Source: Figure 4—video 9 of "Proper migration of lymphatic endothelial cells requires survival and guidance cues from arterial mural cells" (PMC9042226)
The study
The authors image the trunk of living, anaesthetised zebrafish embryos and use cell ablation and inhibitors to test which cells and signals act on lymphatic endothelial cells (LECs) after they have reached the horizontal myoseptum.

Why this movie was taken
It is the vehicle (DMSO) control for treatment with the MEK inhibitor SL327 (10 µM), which blocks ERK activation. DMSO was added at 51 hours post fertilization (hpf). It is a close-up of a trunk overview movie (video 10). Markers: fli1a:nEGFP, in endothelial nuclei, and lyve1b:DsRed2, in lymphatic and venous endothelium. The colours of this file are not stated; the figure uses green for nuclei and grey for DsRed2, so here magenta is probably nuclei and white/grey DsRed2 (unsure). Confocal stacks, single panel. The printed clock runs from 00:00:00 to 17:41:01, apparently h:min:s, about 22 min between distinct frames. Imaging start is given as 51 hpf in the caption but 57 hpf in the figure legend. No scale bar.

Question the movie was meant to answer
How do LECs and their nuclei behave over time in a vehicle-treated embryo: do they change position, number or survival?

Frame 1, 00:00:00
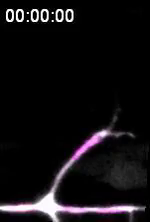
This is a lymphatic sprout in the embryonic zebrafish trunk. LECs arise from the posterior cardinal vein, move dorsally to the horizontal myoseptum, then leave it along arterial vessels to build the main lymphatic trunks (PMC11457512). Vegfc signalling through Vegfr3 is known to act through ERK in these cells and supports their sprouting and proliferation (PMC6516831). This DMSO embryo shows how LECs behave when ERK signalling is left intact, the baseline for judging MEK inhibition.

Here, one LEC is extending from a strand of lyve1b-positive endothelium, probably LECs along the horizontal myoseptum, with dorsal assumed to be up. Its elongated fli1a:nEGFP nucleus sits well out along the sprout, close behind the leading end, while a thin DsRed2-positive process still links it to a thick junction on the strand. At the tip the cell has two fine protrusions, one continuing dorsally and one turning sideways, suggesting it is probing alternative paths. Further nuclei lie along the strand, but their number is hard to count where signal saturates. The smooth, intact nucleus gives no sign of death. No artery is evident in this close-up, but the trunk overview of the same embryo shows DsRed2-negative endothelial nuclei beside the sprout's course and above it at the dorsal midline, probably an intersegmental artery and the vessel it joins.

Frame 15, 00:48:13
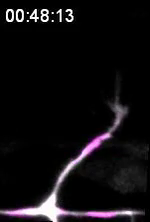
The leading LEC has settled on the dorsal path. By 24 minutes it had withdrawn most of its sideways protrusion, while the dorsal one lengthened, thickened and forked. That fork has now become a broader, ruffled front with a fine filopodium reaching further dorsally. Such selection probably reflects actin-driven protrusions being stabilised where adhesion or guidance cues are favourable; Vegfc and arterial chemokines are candidates from other work, not tested here.

The nucleus has barely advanced, so the cell's front has moved ahead while its body lags, now tapering more at both ends. Its single, intact nucleus shows neither division nor death, and the cell remains tethered to the strand.

Along the strand on the sprout's leaning side, two nuclei appear to shift toward the sprout base, the nearer one merging into the saturated junction. These LECs may be moving up to follow the leader, though saturation prevents tracking that nucleus further.

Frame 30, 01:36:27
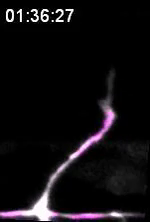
The leading LEC's body is now catching up with its front. The dorsal tip has gained little ground, but its single fine process has thickened into a steadier extension and one lobe of the ruffled front has withdrawn. Meanwhile fli1a:nEGFP signal has spread forward through the narrow neck, faintly at first and then strongly, to just behind that front. Its rear has not moved, so the nuclear signal is now nearly twice as long.

The immobile rear is probably a different nucleus rather than a stretched end. In the trunk overview of the same embryo, a bright, DsRed2-poor nucleus bulges from the outer side of the oblique shaft at this spot, likely a blood-vessel cell that the LEC is crawling along. The LEC's own nucleus would then simply be advancing past it, probably pulled by actomyosin and microtubule forces, with some stretching in the neck. No rounding or condensed chromosomes appear, although mitosis could fall between frames. Nothing suggests fragmentation or death.

The strand, junction and surrounding tissue drift sideways together, so most strand-nucleus movement here is drift; the nucleus on the leaning side comes only slightly closer to the sprout base, weak evidence for a follower.

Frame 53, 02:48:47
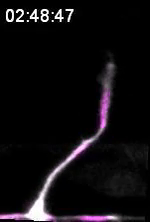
The leading LEC has moved its nucleus out of the oblique shaft and into the straight dorsal segment. Its tip extends dorsally first, over about 48 minutes, while the nucleus lags near the bend. In the last 24 minutes the tip gains little, but the nucleus passes the bend, leaving a thin DsRed2-positive neck with no fli1a:nEGFP signal. This looks like stepwise migration: the front probably anchors, then cytoskeletal forces pull the nucleus forward.

A second nEGFP signal stays exactly where the rear of the earlier signal lay. It is probably not an LEC left behind: in the trunk overview it is a separate nucleus on the outer side of the shaft, poor in DsRed2 and fixed relative to a neighbouring blood-vessel nucleus, so it more likely belongs to an adjacent vessel. The apparent doubling therefore does not require a division or a second LEC nucleus in the sprout. Both nuclei remain smooth and intact, without signs of death.

The strand nucleus on the leaning side now lies farther from the junction, weakening the idea that it was a follower.

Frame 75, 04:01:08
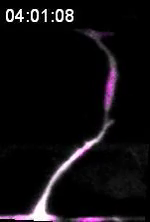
The leading LEC keeps climbing and reaches the level of the dorsal vessels, where it starts to turn. A fine process bends back over the sprout base and lengthens. A second, nEGFP-tinged arm then appears at its tip on the other side; it lies where the trunk overview shows DsRed2-negative endothelial nuclei that were there before the LEC arrived. Much of that arm is therefore probably neighbouring vessel signal rather than a second LEC protrusion, and the turn probably marks contact with that vessel. LECs elsewhere spread lengthwise near the dorsal midline to build the dorsal longitudinal lymphatic.

The leading nucleus advances mainly in the first 48 minutes, then nearly stalls as the front spreads. The nucleus beside the oblique shaft does not move, as expected of an adjacent vessel cell, so the gap widens. Behind the leader, brighter DsRed2 ends bluntly at the bend, then extends past it and puts out a short side protrusion. That is probably the front of a following LEC whose own nucleus is still hidden near the base, though cell thickness could also explain the brightness step. The leader's nucleus remains intact, with no loss or new division.

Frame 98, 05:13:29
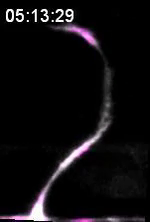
The leading LEC has committed to one side of its dorsal turn and pulled its nucleus round after it. The nucleus stays almost still for the first 24 minutes, then jumps to the turn within the next 24, covering about a fifth of the sprout's length, and finally aligns with the leading process. This again fits stepwise migration, with the front probably anchoring before cytoskeletal forces haul the nucleus forward. The new track is probably a dorsal blood vessel: the trunk overview shows DsRed2-negative endothelial nuclei lying along the outside of this turn, although the close-up leaves most of them out.

Behind the leader, a broad, dim DsRed2-positive process now fills the straight segment and ends bluntly at the leader's thin neck. That is probably a follower's front advancing, though the leader's trailing cytoplasm could look similar. The nucleus beside the oblique shaft stays fixed, so it is probably not this follower's.

At the sprout base, fli1a:nEGFP signal now emerges from the saturated junction. This is the best candidate for the follower's nucleus, lagging far behind its own front. It is not the leaning-side strand nucleus, which remains in the strand. No nucleus fragments or visibly divides.

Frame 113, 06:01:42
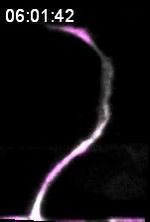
A second LEC nucleus is entering the sprout from the strand, making this a chain of cells sharing one path. The nEGFP signal at the base creeps up over the first 24 minutes, then surges along the oblique shaft in the next 24 until it meets the fixed nucleus lying beside the shaft. The thick junction slims as this happens, as expected if a cell body has left it. The slow-then-fast advance resembles the leader's, so nuclear hauling may be a shared mode of migration. The earlier clear gap between this signal and the fixed nucleus favours a separate newcomer over one nucleus stretching.

The fixed nucleus still holds its place against the neighbouring vessel, so it remains a probable blood-vessel cell rather than a member of the chain. Brighter DsRed2 extends round the bend and the dim process above reaches further dorsally, consistent with the follower's front leading its nucleus. The leader's nucleus creeps along its arm but its tip gains little. No nucleus visibly fragments or is clearly lost.

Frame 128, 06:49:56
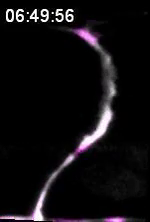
The follower LEC is gathering itself up behind the leader. Over the first 24 minutes its nEGFP signal clears from the lower shaft and bunches against the fixed nucleus beside the shaft. In the next 24 the LEC's body and nucleus slide past that nucleus to the bend and shorten, the DsRed2 signal brightening as cytoplasm probably gathers. A thin neck remains below, consistent with rear contraction drawing the cell body forward. The DsRed2-poor gap left at its rear is largely where the fixed, probably blood-vessel nucleus is uncovered, so it need not mark a boundary between two LECs; the small swelling below may be a tail or another cell's front.

The leader's nucleus has slipped back toward the turn and become more compact, by more than the slight drift, and faint processes now appear on its opposite side. It is probably exploring again, so "committed to one side" was premature. Along the strand, the leaning-side nucleus shifts toward the sprout base, modestly supporting it as a candidate follower. No nucleus fragments or visibly divides.

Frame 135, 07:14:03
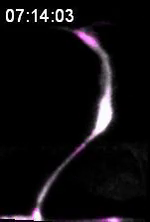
The follower LEC has hauled its body round the bend into the straight dorsal segment. The bunched mass is now one shorter, thicker spindle: its front has advanced and its rear has come up further, leaving a thin, taut DsRed2-positive neck. This fits actomyosin contraction at the rear drawing a cell body toward an anchored front. Rounding before mitosis is at least as likely: only one LEC nucleus has been traced into this mass, and in the less saturated trunk overview its nEGFP is weaker and spread through the spindle rather than held in a clear nucleus, as after nuclear envelope breakdown. Residual saturation still hides any chromosomes.

The narrow streak of nEGFP beside the neck is not a torn or trailing tail. In the overview it is the edge of a bright, intact, DsRed2-poor nucleus lying against the shaft, which has not moved and is probably a blood-vessel cell. With the LEC's body gone past it, it is plainly separate.

At the sprout base, nEGFP is more distinct above the junction, possibly another nucleus poised to enter. The leader's nucleus stays put and intact while its opposite process thins and lengthens slightly, so it is still undecided.

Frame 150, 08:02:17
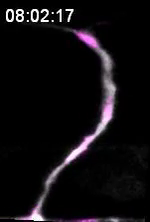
The follower LEC has probably divided. Within 24 minutes its compact spindle lengthens and dims, with nEGFP strung out through the straight segment; by 48 minutes two elongated LEC nuclei lie apart, one in the straight segment and one stretching from the bend down the oblique shaft, joined by a DsRed2-positive neck with little nEGFP. Only one LEC nucleus was traced into the mass, it rounded up and lost its clear nuclear outline, and the lower nucleus appears from the bend without an nEGFP trail from the base. Two LECs that had been crowded together and slid apart, or an unseen entry from the strand, remain possible, because no mitotic figure was caught. The fixed nucleus beside the shaft still lies under the lower LEC and makes its signal look longer.

DsRed2-rich cytoplasm moves dorsally to just behind the leader, suggesting the upper follower's front is advancing while its nucleus lags. The leader lengthens its original arm as the opposite process weakens, so it again favours that side, with its nucleus nearly still. Along the strand, leaning-side nEGFP stretches and shifts toward the sprout base, strengthening the case for a follower there. No nucleus visibly fragments.

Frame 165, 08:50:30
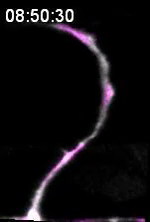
The LECs in the sprout are spacing out along the path, as the leader and upper follower advance while the lower follower gives ground. The leader has chosen its original side again: the opposite process disappears, and its nucleus stretches and slides along the surviving arm by more than the drift. The upper follower's nucleus climbs the straight segment mostly in the first 24 minutes, then nearly stalls, having entered the DsRed2-rich stretch already ahead of it. This again fits front-first migration, with the nucleus hauled up afterwards.

The lower follower's nucleus slips back toward the base, partly uncovering the fixed vessel nucleus beside the shaft, whose signal now forms the forward end of what looks like one long nucleus. A short spike sprouts from this cell's side. The neck above thins, perhaps because its forward hold gave way. DsRed2 thickens and brightens near the base, which could be its displaced cytoplasm or another LEC entering; saturation hides any nucleus there. The leaning-side strand nucleus fades at the frame edge without entering, so its follower role stays unproven. Three LEC nuclei persist in the sprout, none visibly dividing or fragmenting.

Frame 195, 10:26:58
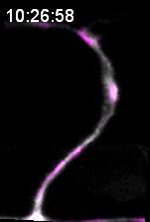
The sprout's LECs now spread their nuclei over more of the path, and the leader has probably divided. Its nucleus first shortens and thickens, then lengthens again over the next 24 minutes. By 10:02 it has resolved into a bright nucleus at the turn and a fainter nEGFP streak farther along the arm, and the gap then widens as the process reaches onward. In the trunk overview the streak travels inside the DsRed2-positive arm, away from the turn, as expected of a departing LEC daughter rather than a fixed vessel nucleus. No mitotic figure appears, though, and the unequal brightness leaves room for nuclei that had overlapped.

In the oblique shaft, the lower follower retracts its side spike and its nucleus slides further back toward the base, pulling clear of the fixed vessel nucleus. That separation, with thinning of the LEC's own nucleus, gives the row of nEGFP segments, so no extra cell is needed here.

The upper follower's nucleus barely advances and becomes more compact, while its dim DsRed2-positive cytoplasm broadens around it, suggesting spreading rather than climbing. No clear fragmentation suggests death.

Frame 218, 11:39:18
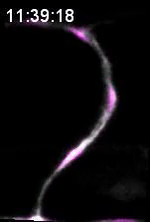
The lower follower reverses and climbs again, gathering itself up from behind. In the first 24 minutes its nEGFP clears from the lower shaft and collects into a thick, bright mass against the fixed vessel nucleus. Over the next 48 minutes its trailing end is drawn in, leaving a thin DsRed2-positive neck above a smaller junction. Rear contraction, probably actomyosin-driven, is the likeliest cause. The forward edge of the nEGFP hardly moves because it is set by the fixed nucleus, not by the LEC, so it does not show a held front. By the end, DsRed2-rich cytoplasm extends dorsally ahead of the nEGFP, consistent with a new front forming.

The upper follower's nucleus lengthens and settles slightly back toward the base. The leader nucleus at the turn slides gradually along its arm, although a faint process persists on the other side. On the leaning side, the strand nucleus visible at the frame edge moves toward the base, but in the trunk overview the strand nucleus nearer the junction rounds up and draws its near end away, so neither is entering. None visibly fragments.

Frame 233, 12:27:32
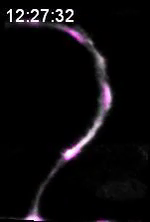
The lower follower keeps drawing in its rear, but its nucleus has not yet moved up into the front formed ahead of it. Within 24 minutes the tapered nEGFP mass shortens into a compact oval and the neck behind it lengthens. It then changes little, ending bluntly with a tiny rear spike, perhaps a retraction remnant. Part of this oval is the fixed vessel nucleus on which the LEC has stopped, so its compactness is partly overlap. Rounding before mitosis could look similar, but no separated daughters appear.

The leader has withdrawn its opposite process again. The nucleus at the turn mostly drifts with the tissue, as does the upper follower's. Brighter DsRed2 behind the leader may mark that follower's front.

At the sprout base, nEGFP becomes more distinct as the junction grows taller, possibly another nucleus nearing entry. It does not come from the leaning-side strand: in the trunk overview the nearest strand nucleus there stays compact and well away from the junction, while the outer one visible at the frame edge closes up on it. No nucleus visibly fragments.

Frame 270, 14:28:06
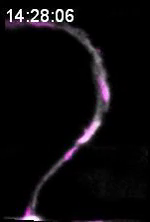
The lower follower has finally hauled its nucleus into the front formed ahead of it. The compact mass stretches forward over the first 48 minutes, with thin nEGFP trailing behind, then resolves into two nuclei: a thick one in DsRed2-rich cytoplasm near the bend and a slimmer, DsRed2-poor one at the mass's former position. The thick one is the LEC. The slim one is the fixed, probably blood-vessel nucleus beside the shaft, uncovered again as the LEC passed it, so the separation is neither a division nor a gain of a cell.

The leader nucleus at the turn slides well along its arm, mostly in the first 72 minutes, leaving DsRed2-positive cytoplasm across the turn. The upper follower's nucleus edges only slightly dorsally. A blunt DsRed2-positive flap behind it, beside the next cell's front, probably marks its rear overlapping that cell.

At the sprout base, nEGFP rises beside the neck within 48 minutes, on the side away from the leaning-side strand, then stalls, strengthening the case for a nucleus awaiting entry. No nucleus visibly fragments.

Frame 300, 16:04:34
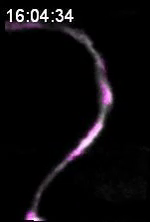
The lower follower spreads back over the neighbouring vessel nucleus instead of climbing on. Its thick nucleus keeps its forward limit near the bend but lengthens toward the base, and its DsRed2-rich cytoplasm extends back over the slimmer, fixed nucleus, whose position does not change. By the last 24 minutes their nEGFP is continuous. This is an LEC overlapping a stationary neighbour, so the fused signal does not mean a cell was lost.

The upper follower's nucleus stretches a thin nEGFP extension dorsally over the first 48 minutes, then its bulk shortens and settles slightly basally, leaving a faint patch ahead. This is probably a pulled nucleus that recoiled; another endothelial cell or a division remains possible. Its trailing flap is drawn in.

The leader's nucleus slides toward the frame edge, and DsRed2 thins behind it. At the base, the waiting nucleus becomes rounder beneath the neck but does not enter. The strand has drifted largely out of view. No nucleus visibly divides or breaks up.

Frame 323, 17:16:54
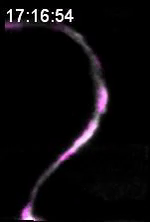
At the sprout base, the LEC that has been waiting is now probably beginning to enter the sprout. Its rounded nucleus changes little for 24 minutes, then sends a tapered nEGFP extension up beside the neck within the next 24 and holds there. The bulk stays at the junction, as expected early in nuclear hauling, though saturation and the frame edge hide its full extent.

The leader's nucleus slides along its arm beyond the drift, mostly in the last 24 minutes, and is now largely out of view. A faint nEGFP patch appears behind it at the turn, its owner unclear. The upper follower's nucleus instead settles basally, nearly closing the gap to the lower follower. The weak patch ahead stays behind as the nucleus retreats, so a stretched tip that simply recoiled no longer explains it well.

In the oblique shaft, the lower follower's nucleus stays overlapped with the fixed vessel nucleus. Over 17 hours, these vehicle-treated LECs keep rearranging and their nuclei persist without visible breakup; overlap and cells leaving view leave the final number unresolved.

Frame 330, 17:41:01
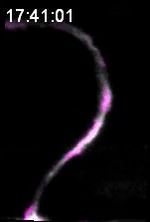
The LEC chain mostly holds its arrangement in this last step. The nuclei of the two followers shift little beyond the sideways drift of the whole sprout, and the leader's remaining visible nEGFP does the same, so its slide along the arm has paused. Such a pause fits the stop-and-go movement seen throughout. In the oblique shaft, the lower follower's DsRed2-rich cytoplasm reaches slightly farther back over the fixed vessel nucleus, probably continued overlap, though saturation blurs the boundary.

At the base, the waiting nucleus keeps its tapered extension but climbs no farther, while DsRed2 brightens beside it at the junction. Its entry is therefore still unproven. The weak nEGFP patches at the turn and ahead of the upper follower persist, making brief recoil artefacts less likely, but their owners remain unknown.

No nucleus visibly divides or breaks up. In this vehicle control, LECs reposition repeatedly without visible signs of death, but overlap, saturation and cells leaving view prevent a firm final count.

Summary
Lymphatic endothelial cells (LECs) leave a lyve1b-positive strand, probably at the horizontal myoseptum, and climb dorsally as a chain along one path. At 00:00 one nucleus lies in the sprout, behind a tip with two fine protrusions. The leader keeps the dorsal one by 00:48, moves its nucleus past the bend by 02:48 and round the dorsal turn by 05:13. A second LEC nucleus enters from the strand around 06:01, and its cell rounds up at 07:14; by 08:02 two follower nuclei lie apart, probably daughters. The leader's nEGFP also splits in two by 10:02, and one part runs ahead along the arm. The lower follower slips back (10:26), climbs (12:27) and passes the bend region (14:28). A further nucleus waits at the base to the end (17:41). A second nEGFP signal in the oblique shaft never moves and is poor in DsRed2: in the trunk overview it is a separate nucleus beside the sprout, probably in an artery. Fronts usually extend first and nuclei follow in jumps, probably hauled by actomyosin and microtubule forces. In other work, LECs leave the myoseptum along arteries (PMC11457512), and Vegfc–Vegfr3 signals through ERK (PMC6516831); ERK was not measured here.

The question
Partly answered. Position is clear: LECs advance dorsally and turn (00:00, 04:01, 08:02), though individual nuclei also pause and slip back. Number rises: LEC nuclei in the sprout go from one to two (06:01), three (08:02) and probably four (10:26), by entry from the strand and probable division, but no mitotic figure was caught. Survival looks good: no nucleus visibly fragments through 17:41, although no death marker was used and some cells leave view. In the matching SL327 close-up the sprout does not climb but loses about half its height while its nuclei crowd together, so the contrast supports a MEK requirement; that is one embryo each. In other work, SL327 about halved LEC progenitor number (PMC6516831). The printed clocks disagree (about 24 min per stack here, 28 min in the overview), so durations are uncertain by nearly a fifth.

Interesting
1. Nuclei advance in jumps behind extended fronts (04:49, 06:01, 14:28), so nuclear hauling may limit LEC speed. The pattern is fairly sure, the mechanism a guess. Faster imaging of F-actin and myosin, with LEC-specific myosin or LINC-complex inhibition, would test it.

2. LECs probably divide while migrating: the follower rounds up and its nEGFP spreads before two nuclei separate (07:14 to 08:02), and the leader thickens before its signal splits (by 10:02). Moderately sure for the follower, less so for the leader. H2B-labelled LECs imaged every few minutes would settle it, and SL327 would test whether division needs ERK.

3. DsRed2-negative nuclei line the route, beside the oblique shaft and at the turn, some present before the leader arrives (03:12). The sprout may follow an intersegmental artery to the dorsal vessel and turn there. Their presence is sure, their arterial identity likely. An arterial reporter such as flt1:YFP, with ablation of that artery, would test guidance. Weak nEGFP patches at the turn and ahead of the upper follower at 17:41 remain unidentified.

